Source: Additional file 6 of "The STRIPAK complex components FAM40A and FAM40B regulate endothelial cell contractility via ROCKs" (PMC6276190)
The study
The authors use siRNA to deplete FAM40A, FAM40B or CCM3, components of the STRIPAK protein complex, in human umbilical vein endothelial cells (HUVECs), and examine the actin cytoskeleton, cell junctions and behaviour in culture.

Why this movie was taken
It belongs to a set of six from an in vitro angiogenic loop formation assay: control, FAM40A or FAM40B siRNA, each without or with "Y" (presumably the ROCK inhibitor Y-27632). By its caption this one is FAM40B siRNA without inhibitor; no label in the frames confirms this, and which of two FAM40B siRNAs was used is not stated. Cells were seeded on a layer of Matrigel 48 h after transfection. Single-panel phase contrast, no fluorescent marker. Methods: filming began 1 h after seeding, one frame per 30 min for 24 h (47 frames here); 4× or 10× objective, not specified. No clock or scale bar.

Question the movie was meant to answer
How do HUVECs given FAM40B siRNA behave and arrange themselves on Matrigel over about a day?

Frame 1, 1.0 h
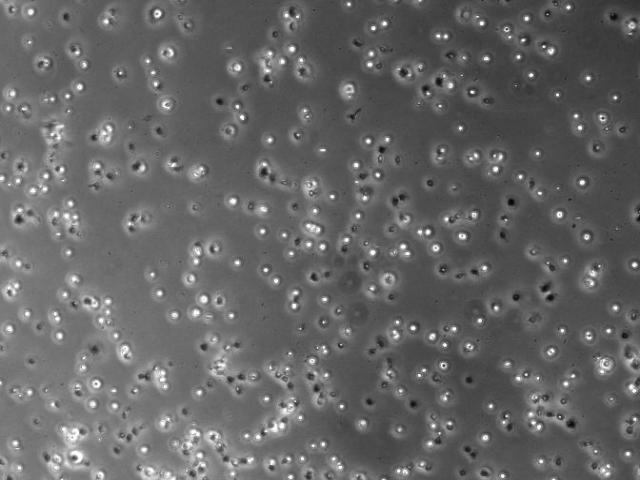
Endothelial cells are starting to organise on Matrigel, a soft gel rich in laminin and collagen IV. HUVECs normally grip such a gel through integrins and extend protrusions, while actomyosin pulls on the matrix. Tension carried through the gel and direct contact guide cells toward one another. They then align into cords, held together by VE-cadherin junctions, that enclose cell-free loops within hours. This tests self-organisation, without the flow, pericytes or full lumens of a real vessel.

By the caption, these cells received siRNA against FAM40B, a component of STRIPAK, a complex that couples the phosphatase PP2A to kinases, including those bound by CCM3. STRIPAK influences actin and contractility, so losing FAM40B could alter protrusion, traction or junction stability; the frames cannot show how much protein remains.

An hour after seeding, the population is still mostly individual cells that have barely spread: most are round and strongly refractile, as expected of cells just settled from suspension. Some sit in clumps or short rows, and a few darker cells may be flattening, although different focal depths could look similar. The clumps could be early adhesion or simply uneven seeding. No continuous cords or closed loops exist yet, so any network must be built from here.

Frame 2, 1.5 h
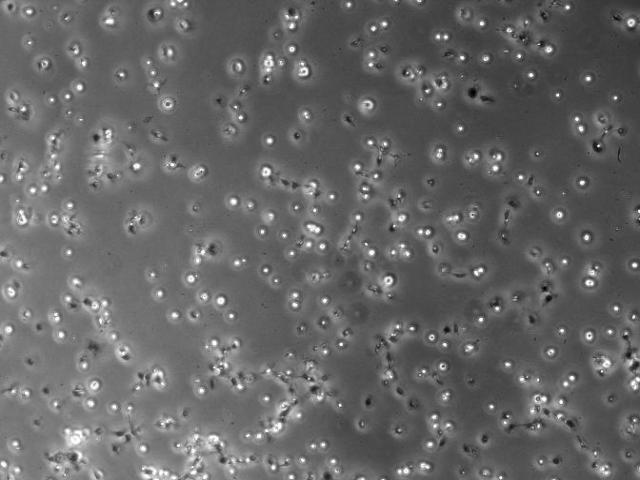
A subset of the endothelial cells has gripped the gel and begun to elongate, starting the first multicellular chains. Many of the darker cells, compact half an hour ago, are now angular or spindle-shaped with thin processes. This supports the earlier reading that at least some were flattening. Between two neighbouring clumps, a row of dark cells has become pointed and aligned end to end, and short branched chains now run through the denser lower part of the field.

Most cells in these chains have moved little, so the links arise mainly by cells reaching toward close neighbours. Integrin-driven actin protrusion is the probable engine, with traction on the gel helping alignment; phase contrast cannot show whether VE-cadherin junctions have formed at the contacts.

Many cells stay round and refractile in the same places, perhaps slow to adhere or not viable. FAM40B siRNA has therefore not prevented early protrusion, though whether its pace is normal needs the control. No loop has closed.

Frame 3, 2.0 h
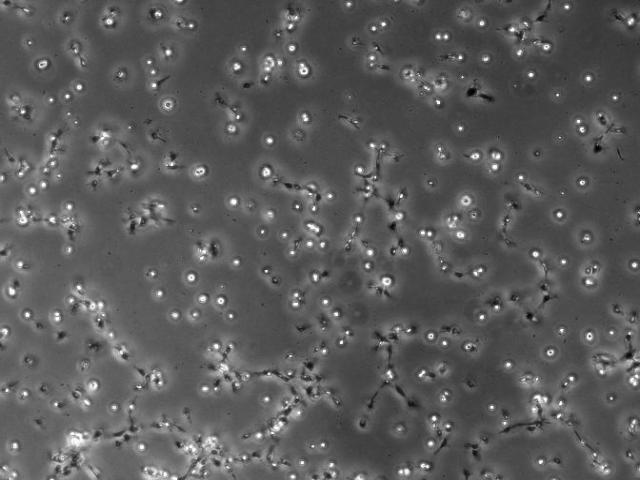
The endothelial cells are now joining short chains into longer, branched cords. Beyond the lower clumps, three rows of cells have lengthened and straightened into a forked strand whose spindle-shaped arms meet at a refractile node. Along a diagonal row on the left, a newly stretched cell nearly fills the gap between two clumps that have barely shifted, so bridging still comes mainly from elongation rather than migration.

Straight arms converging on nodes suggest that cells are pulling on each other or on the gel, and aligned matrix may be guiding their processes. Phase contrast shows neither force nor fibres, so this remains an inference. Some compact clumps have also put out processes on several sides, showing that they contain active cells.

Recruitment is uneven: many isolated cells remain round and in place, while those with close neighbours more often join cords. FAM40B-siRNA cells can therefore elongate and link up, but gaps persist and I see no clearly closed loop.

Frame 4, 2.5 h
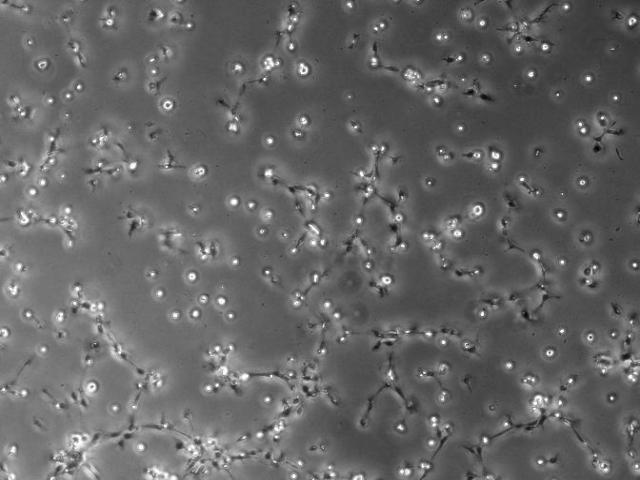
The endothelial cells are merging short chains into longer cords, and tension probably now shapes them. In the centre, separate cells have lengthened into a nearly straight cord, while the lower-left clumps are now bridged by a smooth, arched strand of end-to-end cells. The diagonal row has also closed most of its gap with thin processes. Straight or evenly curved cords fit actomyosin pulling between anchored clumps, perhaps with gel fibres aligning beneath, though neither is visible here.

Links can also fail: the forked strand's upper arm, which reached the central row half an hour ago, now ends short of it, probably because a weak contact yielded as cells pulled apart. One blurred, loosely attached clump on the left is travelling: it has passed beside one spread group and now lies between that group and the next. Its steady drift without visible processes suggests floating or rolling cells rather than crawling ones, so not every cell has yet gripped the gel.

Many isolated cells remain round and unrecruited. FAM40B-siRNA cells thus build multicellular cords, but I still see no clearly closed loop.

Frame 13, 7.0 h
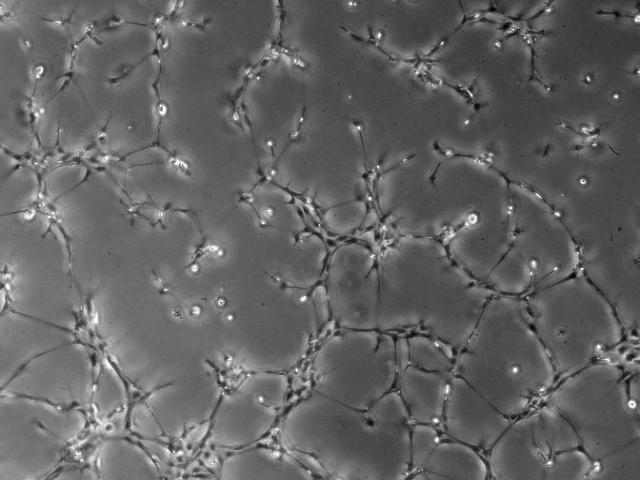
The FAM40B-siRNA endothelial cells have built a branched network with closed loops, the first clear ones in this movie. Spindle-shaped cells form cords around cell-free gel in the lower and right parts, with several cells packed side by side at the nodes. The forked strand that had fallen short of the central cord now joins it, so that failure was local and temporary.

Most loops were in place by 5.5 h; since then, cells have mainly bridged gaps. On the left, opposing cords extended thin processes until they met, and a small ring of cells opened into an angular bridge between neighbours. Protrusion probably makes contact first, then actomyosin tension straightens the link; the taut strands and three-way junctions fit this.

Far fewer isolated round cells remain, so many were probably slow to adhere rather than dead, although some may have detached. A few stay round, and the upper right is still fragmented. Losing FAM40B has not blocked loop formation, if knockdown worked; any difference in extent needs the control.

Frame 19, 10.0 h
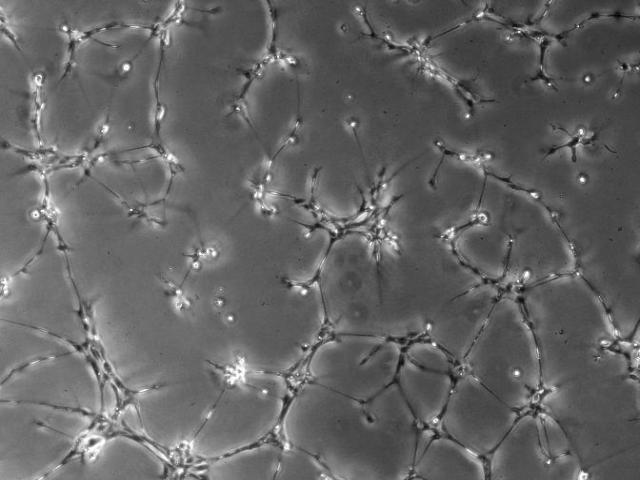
The FAM40B-siRNA endothelial cells have shifted from mainly building the network to remodelling it, with links forming and failing together. On the left, the thin bridge between the upper and lower cords has become a firm strand of end-to-end cells, and the lower cord has narrowed as its cells packed together. New links also joined groups at the upper right.

Elsewhere, loops have opened. The central node held its rightward link at 9 h and had lost it by 9.5 h; the node drew into a compact star, while the freed group stayed almost in place and was tied to the arched cord by a thin process at 10 h. In the same half hour, the cord from the lower-right node to the cluster at the right edge also parted, and both ends drew back. This pattern suggests that contraction outpaced adhesion at weak, thin links, although retraction by individual cells could look similar.

Several nodes, including the lower-left clump, became more compact and refractile, probably as cells gathered and rounded up. In other contractile cultures on Matrigel, long, narrow clusters also break and retract so that neighbouring holes merge (PMC6834294), so breakage alone cannot be attributed to FAM40B loss.

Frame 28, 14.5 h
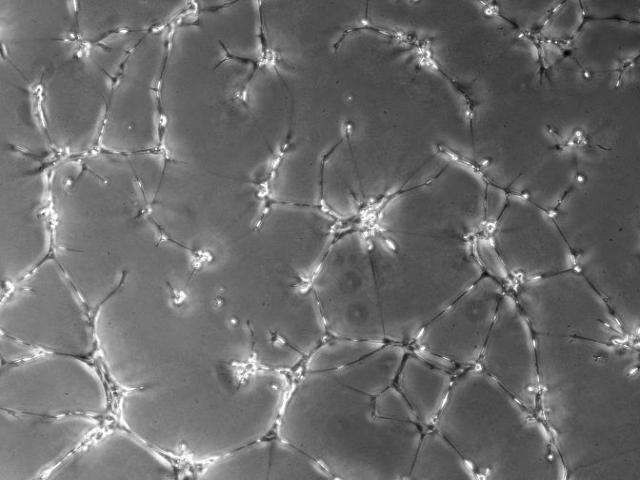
The FAM40B-siRNA endothelial cells are rebuilding loops while compacting existing cords, so the openings seen by 10 h were not the start of general collapse. By about 11.5 h the central star was tied through one spindle-shaped cell to the arched cord, its thin downward process spanned to the lower cord, and a cord from the upper-right group came down onto the arched cord. At the upper left, facing processes met to form a strand that split the large loop there. Two protrusions below and right of the star joined by 12 h, closing another large loop. On the left, a short chain reached an isolated clump by 14 h.

One lower-centre branch lost its leftward tie by 13 h, then attached to a neighbouring node by 14 h, while a separate protrusion grew into a replacement strand. Cells therefore seem able to re-extend after a contact fails.

Parallel strands at the lower left merged into one thick cord, and the star became denser and more refractile, probably through actomyosin pulling and cells piling up. Losses continue: the lower-centre clump's downward link and a lower-right cord have parted. PMC6327038 reports that HUVECs pull Matrigel in beneath their cords, which could help turn thin links into stable ones, but the gel is not visible here.

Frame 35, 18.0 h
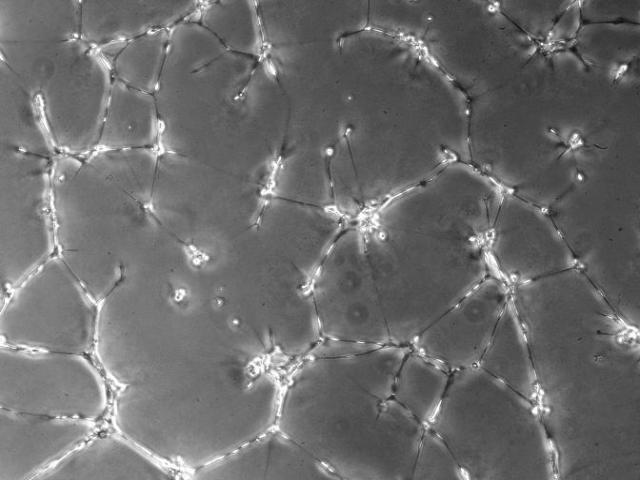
The FAM40B-siRNA endothelial cells are now mainly coarsening their network, bundling parallel strands into fewer, thicker cords while still making some links. The clearest case lies below the arched cord, where the two cords around a narrow oval gap have closed on each other, shrinking the gap to about a fifth of its width at 10.5 h and making one thick, refractile cord. The central star's two strands to the arched cord have merged into one, as have the paired cords at the right end of the lower cord, and the lower-centre clump drew into its neighbouring node. Zippering along cell-cell contacts plus actomyosin pulling would probably explain this, though crawling along shared strands could contribute.

Not every loss is bundling. The lower-centre branch's new, thin link faded and was gone by about 17 h; its freed cell rounded up and drew back into a knot, which opened the small loop there.

Building continues at the upper left, where a cross-link divides a loop and the forked group's arm has reached the top node. The left chain parted by 16.5 h, then nearby cells extended thin processes that had almost or fully rejoined by 18 h; its smaller clump lost its tie by 17 h and stayed isolated. Repair therefore persists, but unevenly.

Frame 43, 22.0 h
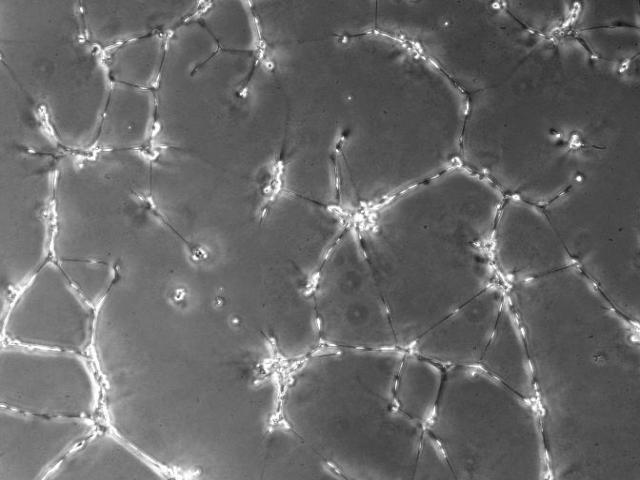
The FAM40B-siRNA endothelial cells are still coarsening their network, now losing a major connection while slowly making small ones. By 20.5 h, the long cord between the bottom-left and lower-centre nodes had parted, leaving rounded, refractile cells at both ends. The lower-centre clump has also become more compact, so contraction probably exceeded what the cord's adhesions could hold, though cells leaving a thin stretch could also cause the break. The strand running beside the lower cord failed too: it parted between 21 and 21.5 h, and its left part is shortening toward the clump.

Bundling continues elsewhere: the paired strands between the arched cord and the clump below it have become one, while small loops at the upper left and upper right have collapsed into knots. The thin strand below the central star, by contrast, has gained cells. One spindle-shaped cell entered it from the lower cord at about 18.5 h and moved up it over the next 3 h, so cells can crawl along an existing strand and reinforce it.

On the left, a process carrying a cell body extended gradually toward a neighbouring spur and had nearly or just met it by 22 h. Protrusion and bridging thus persist late.

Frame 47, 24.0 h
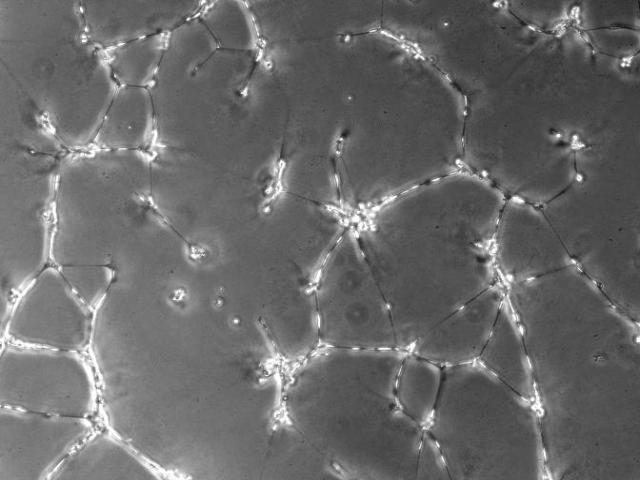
The FAM40B-siRNA endothelial cells end the movie still linking and tightening the network, with no new major break. The cell-tipped branch on the right made contact with the previously isolated clump between 23 and 23.5 h, through a thin process that appeared within one frame interval. By 24 h the clump's other process had shortened, perhaps because the new link redirected its protrusion. At the upper right, another thin process firmed into a link between two groups.

On the left, the process that had nearly met the spur is now a straight strand closing a small triangular loop. The upper-left cross-link has shortened by about a quarter in 2 h, bowing the cords on either side inward, which is good evidence that it pulls on them. The lower-centre clump extends a cell-bearing arm upward, while the central star shows more rounded cells, probably from continued compaction or failing attachment.

Over the day, these cells spread, formed loops and then coarsened them, ending with roughly ten closed loops, wide bare gaps and isolated clumps. The control movie of this set ends with dozens of closed polygons across the whole field. FAM40B siRNA thus did not abolish self-organisation, but it went with a much sparser network; with one field each, plating and viability remain possible causes.

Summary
Endothelial cells on Matrigel build a network by adhering, extending protrusions toward neighbours and pulling on one another or the gel, while weak links fail. At 1 h these cells were mostly round. By 1.5–2 h many had elongated into short chains, usually reaching close neighbours with little migration. The first loops closed at about 3.5–4 h and most were in place by 5.5 h, after many initially round cells had joined or possibly detached.

From about 9 h the cells remodelled the network. The central star lost its rightward link between 9 and 9.5 h, then gained one to the arched cord by about 11.5 h, when new strands also formed at the upper left and upper right. By 18 h parallel strands had merged, and some thin links had failed and pulled back into knots. The long lower cord parted by 20.5 h, yet new contacts still formed until 24 h, leaving fewer cords, compact refractile nodes and wide bare gaps. Protrusion probably makes contacts and actomyosin tension straightens, bundles or breaks them, with cell crawling along strands contributing; force, junctions and matrix fibres were not visible. In other work, HUVEC traction draws Matrigel in beneath the cords (PMC6327038), and long, narrow clusters on Matrigel break and retract (PMC6834294).

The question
The movie answers the descriptive question clearly for this field: HUVECs given FAM40B siRNA spread, align into cords and enclose loops, then coarsen the network while breaking and repairing links.

Beside the other movies of the set, the outcome looks different. Control cells were flatter at 1 h, kept adding and subdividing loops after 7 h, and ended with dozens of closed polygons across the field; FAM40B-siRNA cells began with at least as many visible cells but more round ones, lost loops after about 13 h and ended with roughly ten. FAM40B-siRNA cells with "Y" also flattened early and ended with dozens of loops, as did control cells with "Y". If "Y" is Y-27632, this is what excess ROCK-driven contraction, or poor spreading that ROCK inhibition relieves, would produce. It remains one field per condition, knockdown is not shown, and network form on Matrigel depends on cell density (PMC6834294), so replicates, the second siRNA and counts of attached, living cells are still needed.

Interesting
1. Below the arched cord, two cords around an oval gap closed gradually from about 10.5 to 19 h, forming one thick cord. The steady narrowing suggests slow zippering or contractile creep rather than elastic snapping. I am fairly confident of the closure, less so of its cause. Cell tracking, gel beads and ROCK inhibition added at 11 h would test it.

2. The upper-left cross-link shortened by about a quarter, almost all of it after 22 h, drawing its flanking cords inward. A thin link may therefore carry enough tension to reshape a loop. I am fairly confident of the tension, but not of its source. Laser cutting should make the cords spring back; a myosin reporter would help identify the source.

3. The central star accumulated rounded, refractile cells by 24 h, while a cell from the lower cord moved up its thin lower strand between about 18.5 and 21.5 h. Nodes may compact until cells lose matrix attachment, whereas strands recruit cells by crawling. I am confident of the moving cell, but not of the fate of the star's cells, because piling up looks similar. Caspase and membrane-integrity dyes with nuclear tracking would separate death from crowding.

